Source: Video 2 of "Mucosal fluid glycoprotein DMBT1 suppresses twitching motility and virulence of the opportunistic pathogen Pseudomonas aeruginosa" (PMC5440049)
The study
The authors ask whether human tear fluid affects twitching, a surface movement of P. aeruginosa driven by extension and retraction of type IV pili. They film bacteria at colony edges on gellan gum medium that has absorbed tear fluid or PBS.

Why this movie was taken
It is the tear fluid condition, one of three companion movies; the others are the same wild-type strain, PAO1, in PBS and a pilA mutant that lacks twitching. PAO1 was inoculated under a coverslip on the medium and incubated for 4 h at 37°C before filming. The matching figure used undiluted tear fluid; the movie caption does not give the dilution. Single panel, unlabelled bacteria, differential interference contrast, 60× oil lens, with the colony edge set about halfway across the field. One frame every 10 s for 5 min (31 frames). The caption gives a 20 µm scale bar, but none is visible in the frames checked.

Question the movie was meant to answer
How do the bacteria and the colony edge behave over 5 min on medium with tear fluid?

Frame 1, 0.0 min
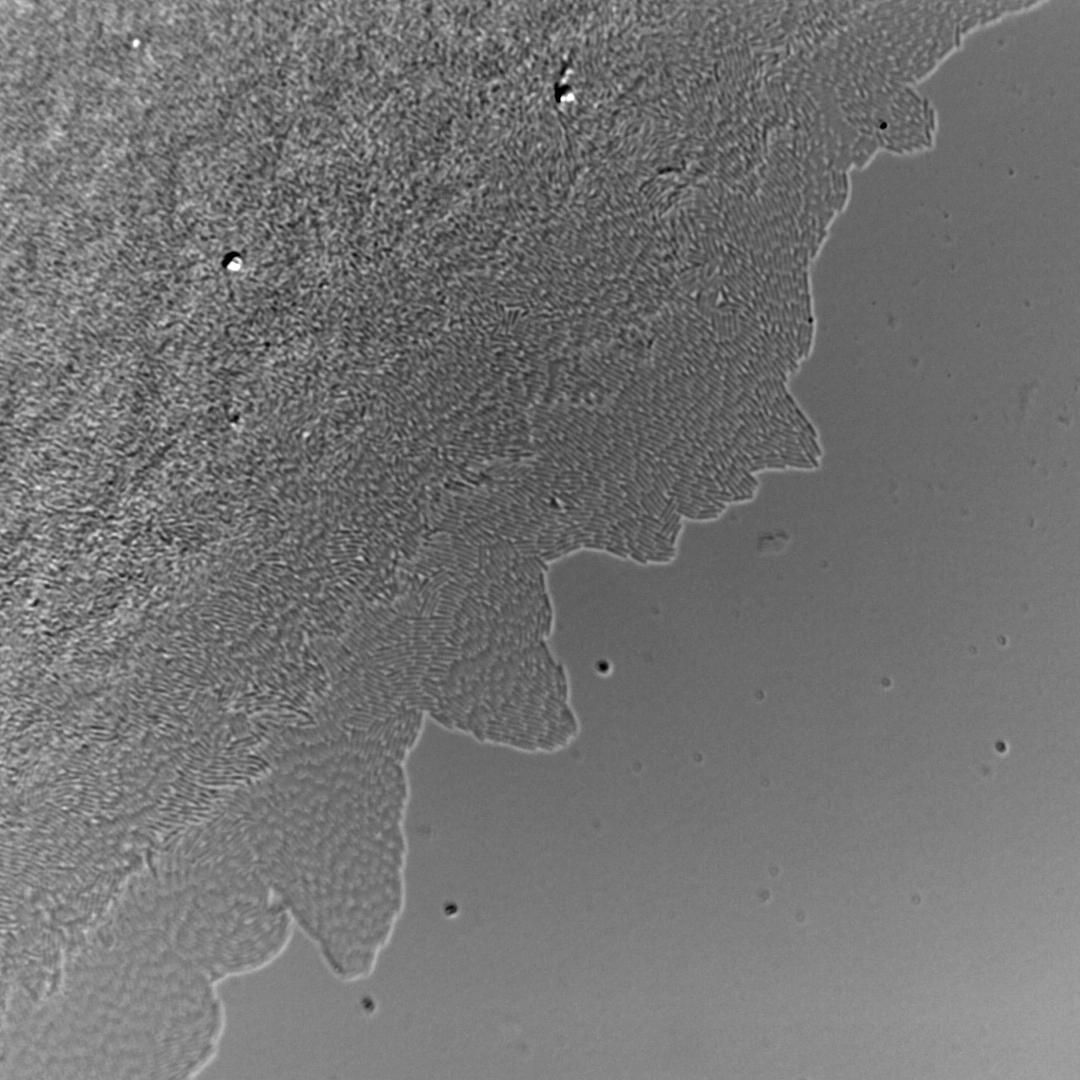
This is a colony of Pseudomonas aeruginosa PAO1 spreading between a coverslip and gellan gum that has absorbed tear fluid. Each rod can extend polar type IV pili, polymers of PilA, which attach to a surface or a neighbour; retraction, powered mainly by the PilT ATPase, then drags the cell forward. In other work on this kind of interface, twitching cells advance as rafts of aligned rods, often leaving a lattice of trails behind them. Growth can also enlarge a colony, as dividing rods push their neighbours outward. The movie asks which behaviour prevails with tear fluid: active rearrangement and advance, or a quiet, packed edge.

After 4 h, the bacteria form a continuous sheet. Near the margin, individual rods lie side by side in locally aligned patches, apparently one cell deep, while the interior is more disordered and probably multilayered. The front projects in blunt lobes and pointed, raft-like tips, with no clear scouts ahead and no open lattice behind. In some lobes the rods are less distinct, perhaps because they are tilted or out of focus. Such lobes could come from collective twitching or from growth of aligned groups, and a single frame cannot separate these; movement over the next minutes can.

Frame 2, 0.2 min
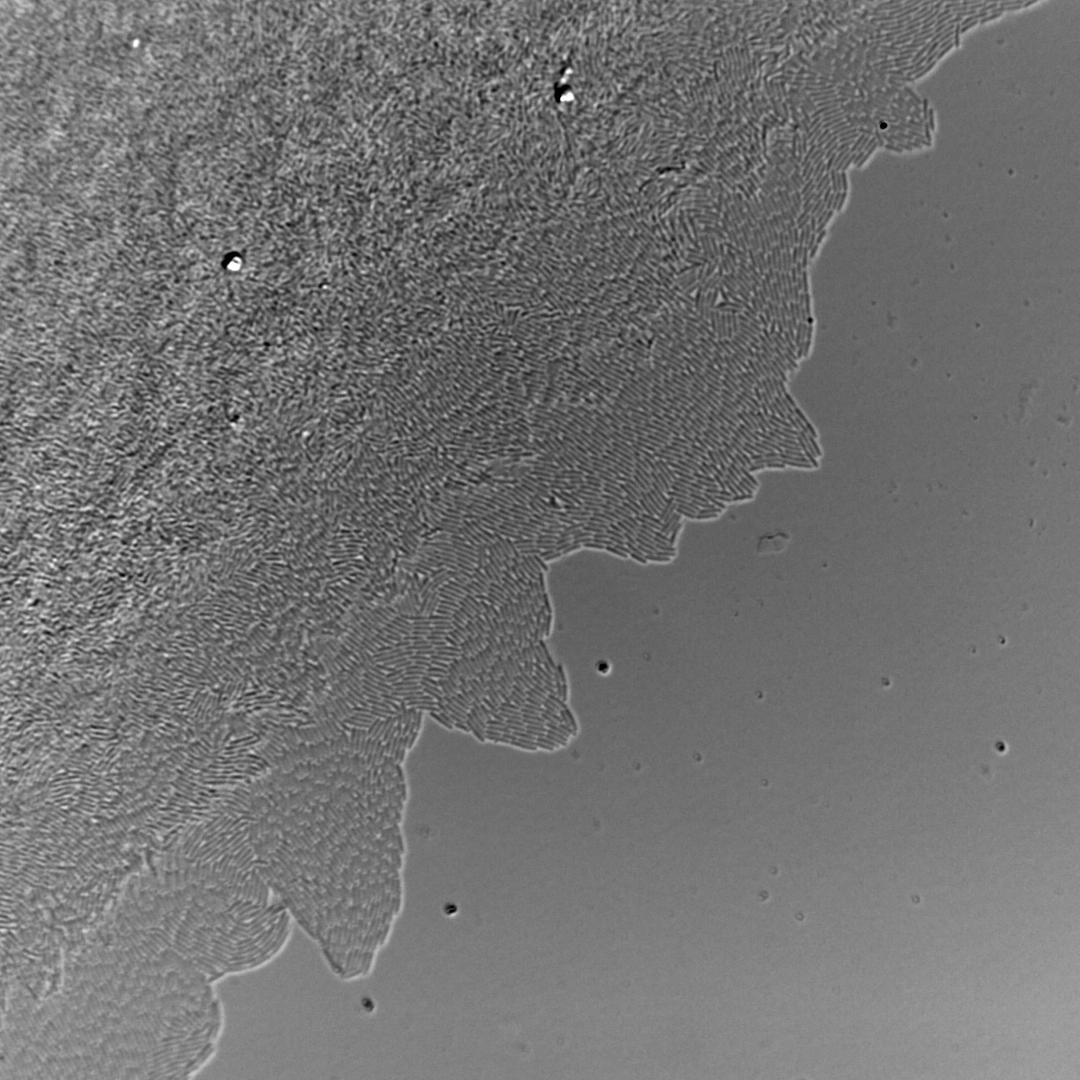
The colony margin barely moves over these 10 s: the pointed rafts, blunt lobes and notches keep their outlines, and no rod leaves the front. Measured against specks on the medium, the clearest tips may already have gained about one twenty-fifth of a cell length, although the focus change makes so small a shift uncertain. Packing gaps just behind the margin and a packet of parallel rods at the base of a lobe persist, so the marginal sheet is not being reshuffled. With PBS, in the companion movie, loose rods shift and rotate visibly within 10 s, so this argues against vigorous twitching at the edge. It does not rule out slow advance. Growth would add under 1% to each rod, too little to see in one cell but enough, summed across many packed rods, to move a tip by a few percent of a cell length.

The interior looks different mainly because focus has sharpened, so its altered texture cannot be read as cell movement. The sharper view also shows packed rods in much of the lobes that looked indistinct before, which favours defocus, though some tilting remains possible. Pili could still be extending and retracting here without net displacement; they are invisible in DIC.

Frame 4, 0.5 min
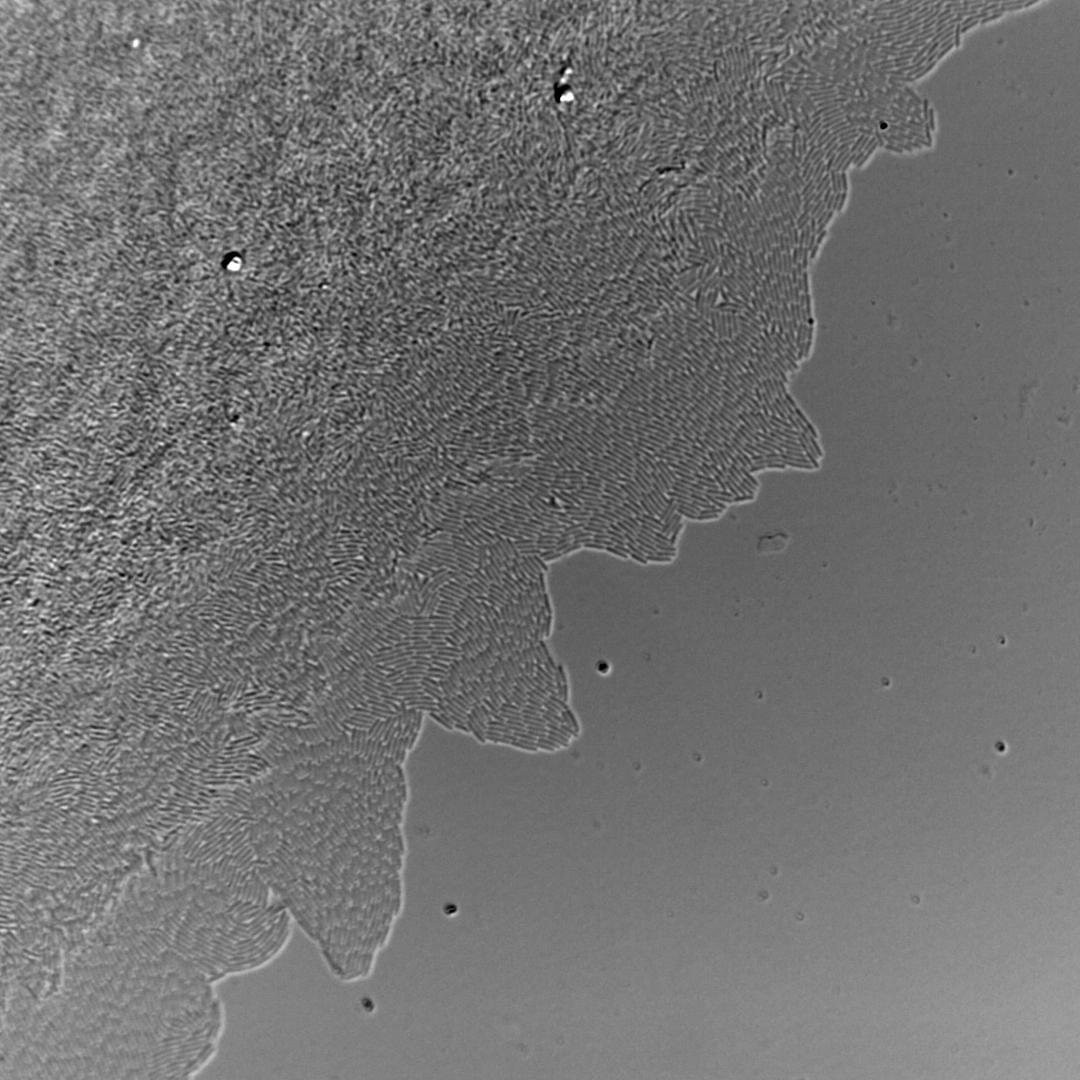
The colony is already creeping outward while staying a cohesive, packed sheet. Over these 20 s several tips move about a tenth of a cell length or slightly less relative to specks on the medium, which hold still. Neighbouring rods keep their places, and no cell or raft breaks away. The notch beside the lobe with the parallel packet shifts outward too, by about half as much, while the notches further along move less.

Growth could explain this. Assuming a doubling time of about an hour, each rod would lengthen by only about 0.4% in 20 s, but extensions summed across some 20 packed cells behind a tip would give a shift of this size without neighbour exchange. Slow, collective pilus pulling could look the same.

The crowded interior shows no streaming: the fine texture of its rods, not just the embedded particles, keeps its pattern and place. Cells in overlapping layers still cannot be followed one by one.

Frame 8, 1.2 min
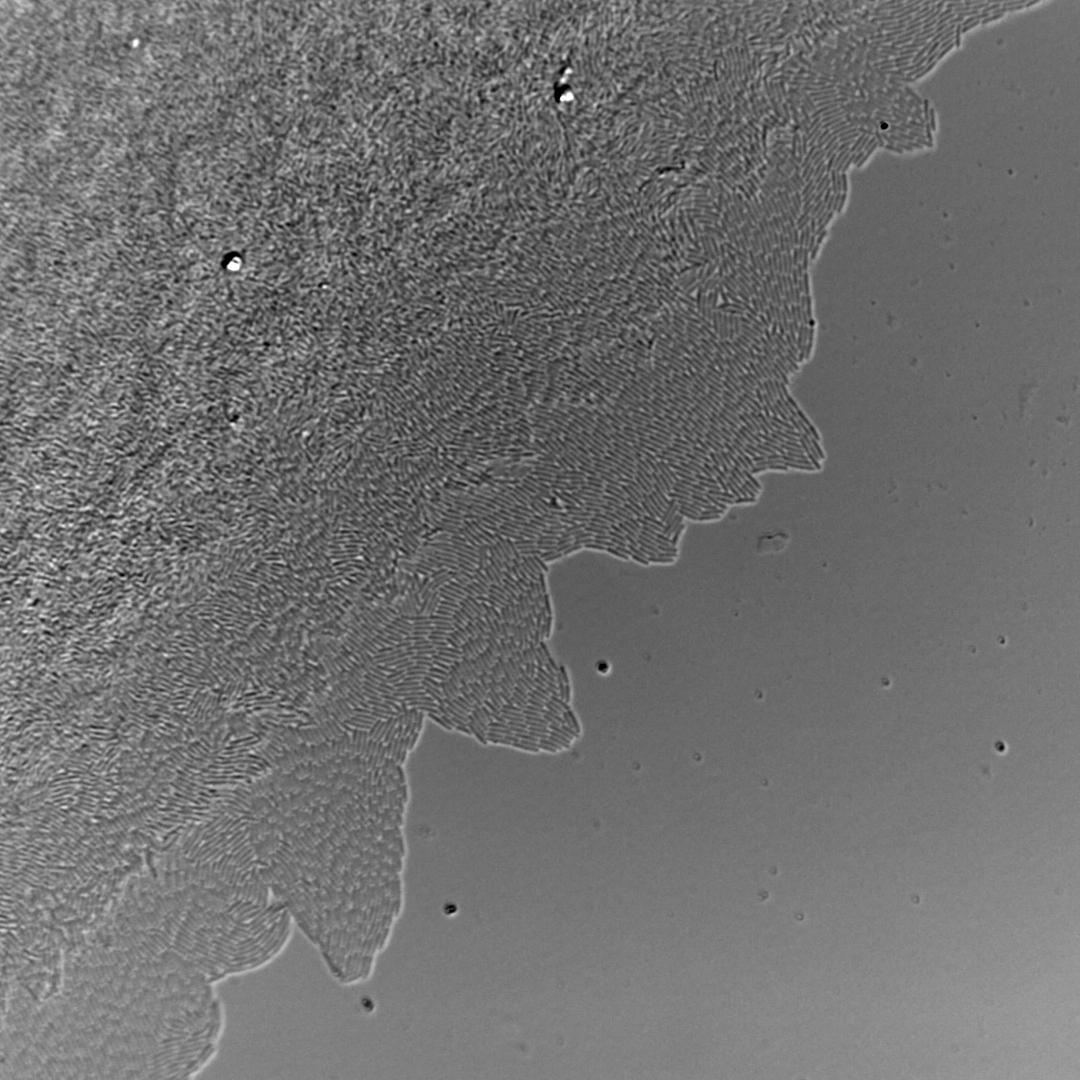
The colony margin is creeping outward as a connected sheet, with no sign of independent twitching. Over these 40 s the exposed lobe tips gain nearly a fifth of a cell length relative to particles fixed on the bare medium, the same direction and pace as before. Cells seven or eight lengths behind the tips move too, but only about half as far, so the sheet is expanding across its depth and not just being shed at its edge. A packing gap and small particles within the marginal sheet are carried along.

Neighbouring rods keep their order, the packet of parallel rods at the lobe base stays intact, and no cell leaves the edge. Growth could supply this: at a doubling time of about an hour, biomass increases about 0.8% in 40 s, and that expansion, directed outward across a band some 20 cell lengths deep, would give a shift of this size. Coordinated pilus pulling remains possible, but the lack of neighbour exchange or reversals gives it no specific support.

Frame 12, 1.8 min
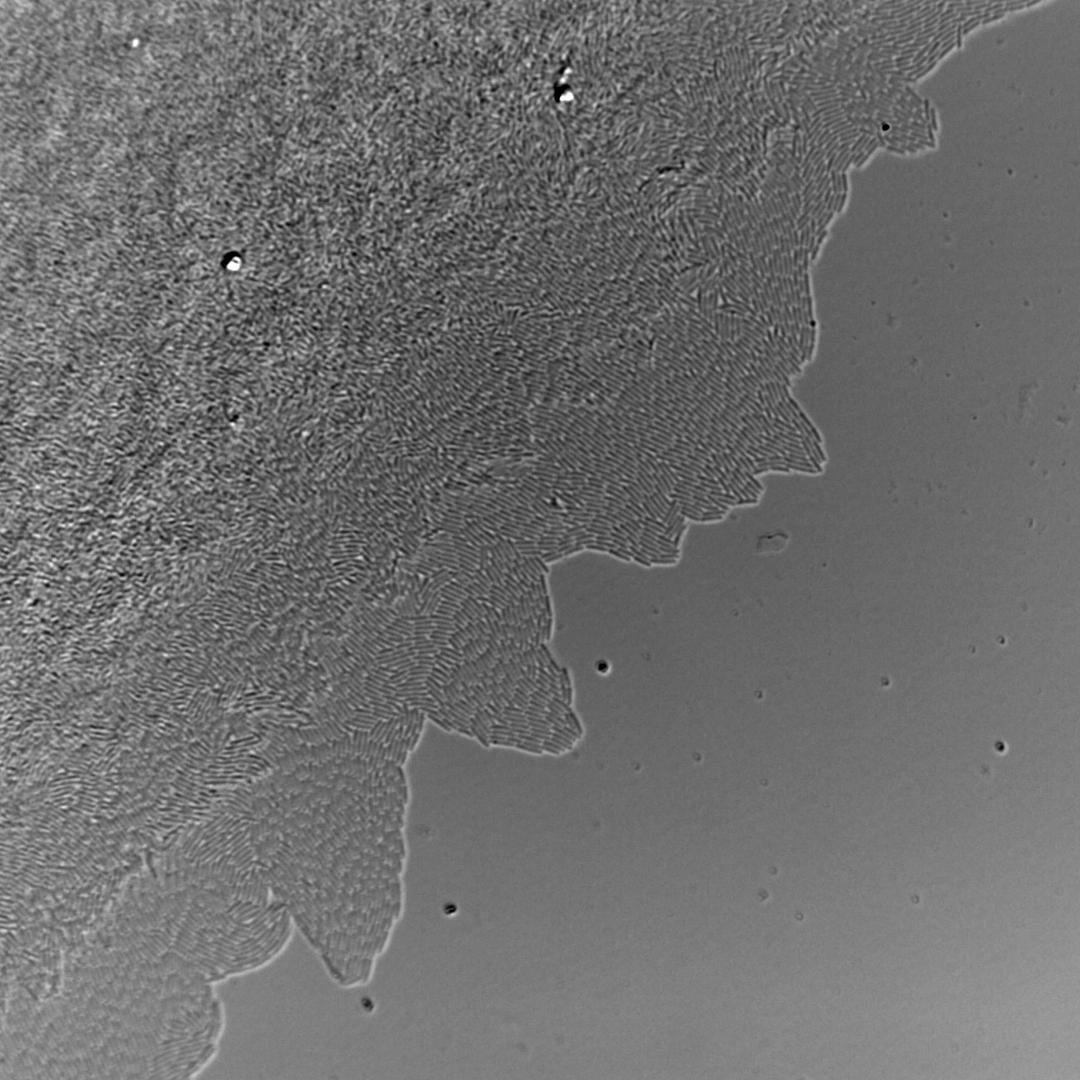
The colony is still creeping outward as one cohesive sheet, at about the same slow pace. Over these 40 s the most exposed raft tips again gain nearly a fifth of a cell length relative to specks fixed on the medium. The notch beside the parallel packet travels almost as far, while the notches on either side of the next large lobe move less. A particle lodged in the uppermost lobe shifts outward by about a tenth of a cell length, which strengthens the view that cells behind the front are carried along. Deep in the colony neither the particles nor the surrounding rod texture moves, so the movement belongs to a band behind the margin.

Rods keep their neighbours, and none slides out, reverses or leaves. At a doubling time of about an hour, elongation across some 20 cell lengths, directed outward, would supply this advance. Growth therefore remains the simplest explanation, although slow coordinated pilus pulling is not excluded. Whether tear fluid causes this quiet behaviour needs the PBS companion movie.

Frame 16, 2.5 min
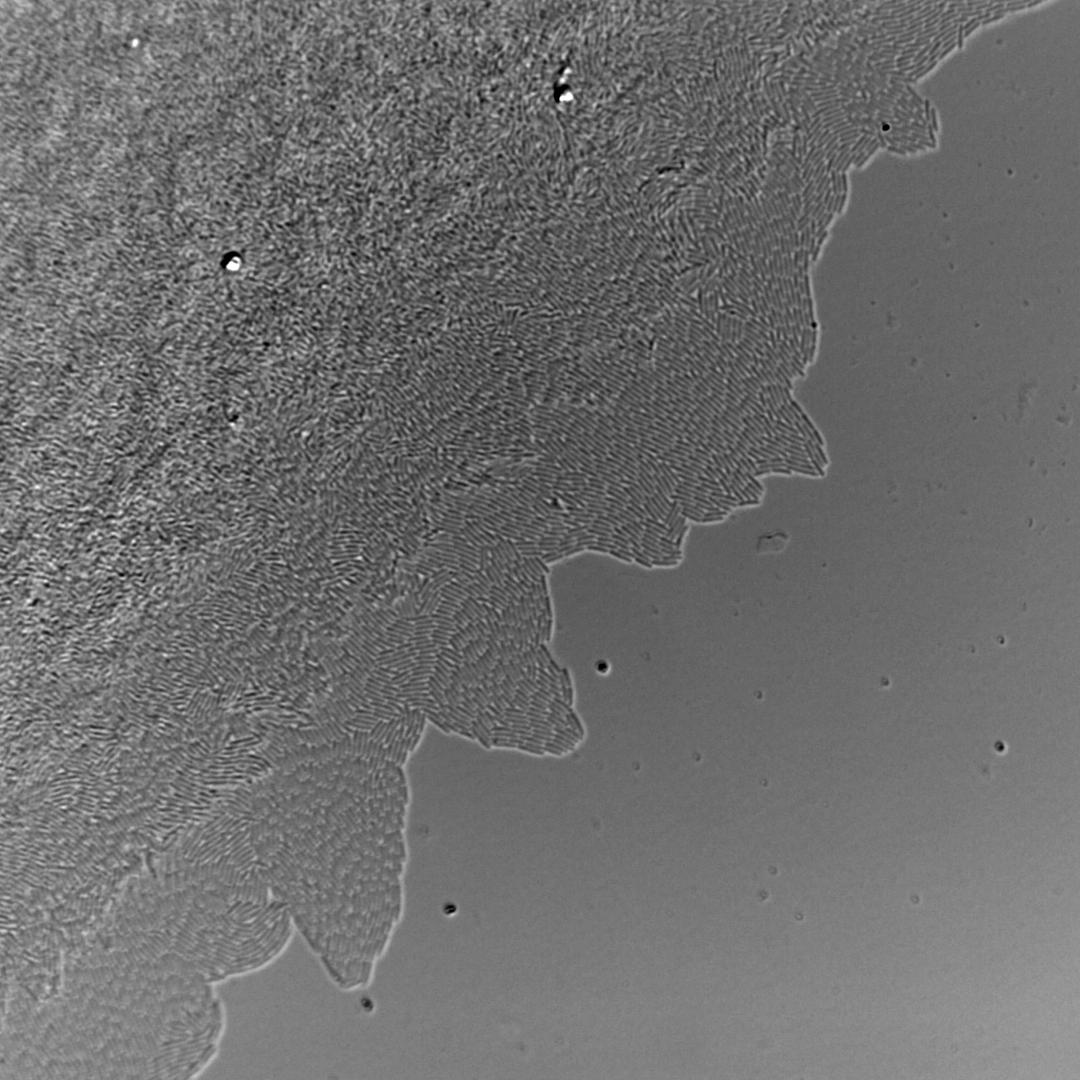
The colony keeps creeping as a connected sheet, and its advance is directional. Over these 40 s the pointed raft tips gain about a fifth of a cell length relative to specks on the bare medium, while straighter flanks, where many rods lie along the margin, push out less. Rods near several clearly resolved tips point roughly outward. Rods elongate along their long axis, so growth of an aligned packet would push the tip more than the sides. This does not exclude twitching, because type IV pili are polar and would also pull along that axis.

The notch beside the parallel packet moves with the sheet nearly as fast as the tips, so advance is not confined to protrusions. A particle on the margin is carried by about a tenth of a cell length, although the one lodged in the uppermost lobe barely moves this time. The parallel packet persists, while a triangular packing gap further back has narrowed. No rod visibly changes neighbours or leaves. The similar gain over successive intervals suits steady growth better than the jerky motion typical of individual twitching, but slow collective pulling remains possible.

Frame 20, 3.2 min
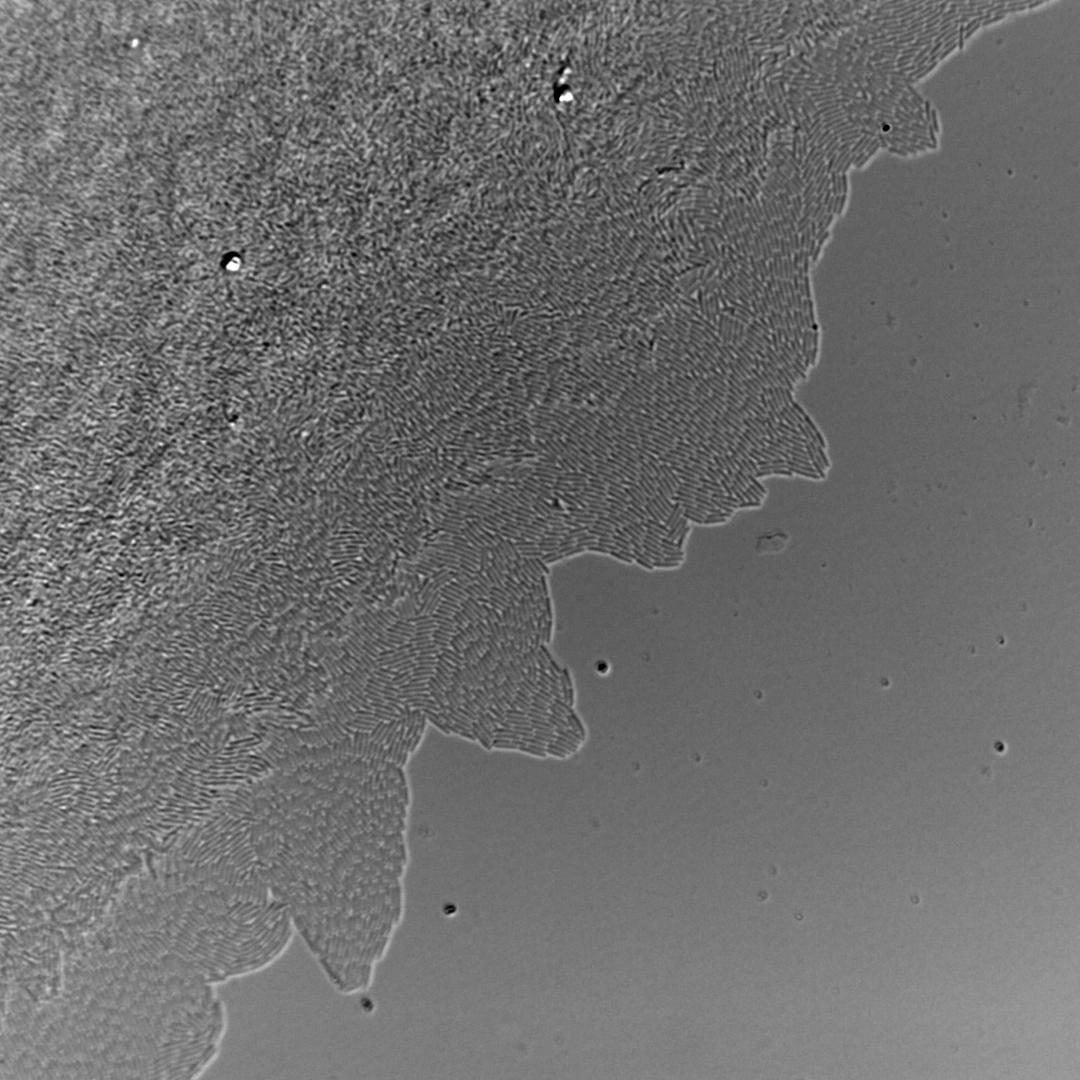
The colony keeps creeping as a connected sheet at much the same slow pace, with no burst of twitching. The clearest raft tips again gain about a fifth of a cell length relative to specks on the medium. Cells seven or eight lengths behind a tip move roughly two-thirds as far, and the notch beside the parallel packet moves with its lobe, while other notches advance less. The particle on the margin is carried along by about a seventh of a cell length and the one in the uppermost lobe stays nearly still, so transport within the sheet is uneven.

The parallel packet persists and no rod visibly slides past its neighbours, so elongation of packed cells still accounts for the motion most simply. If so, the bacteria are alive and growing with tear fluid, and their quiet edge would reflect little effective twitching rather than arrested metabolism. A particle within about a cell length of the lowest pointed tip is not drawn toward it. That shows no pilus pulling, but it is weak evidence, because the particle may be stuck down.

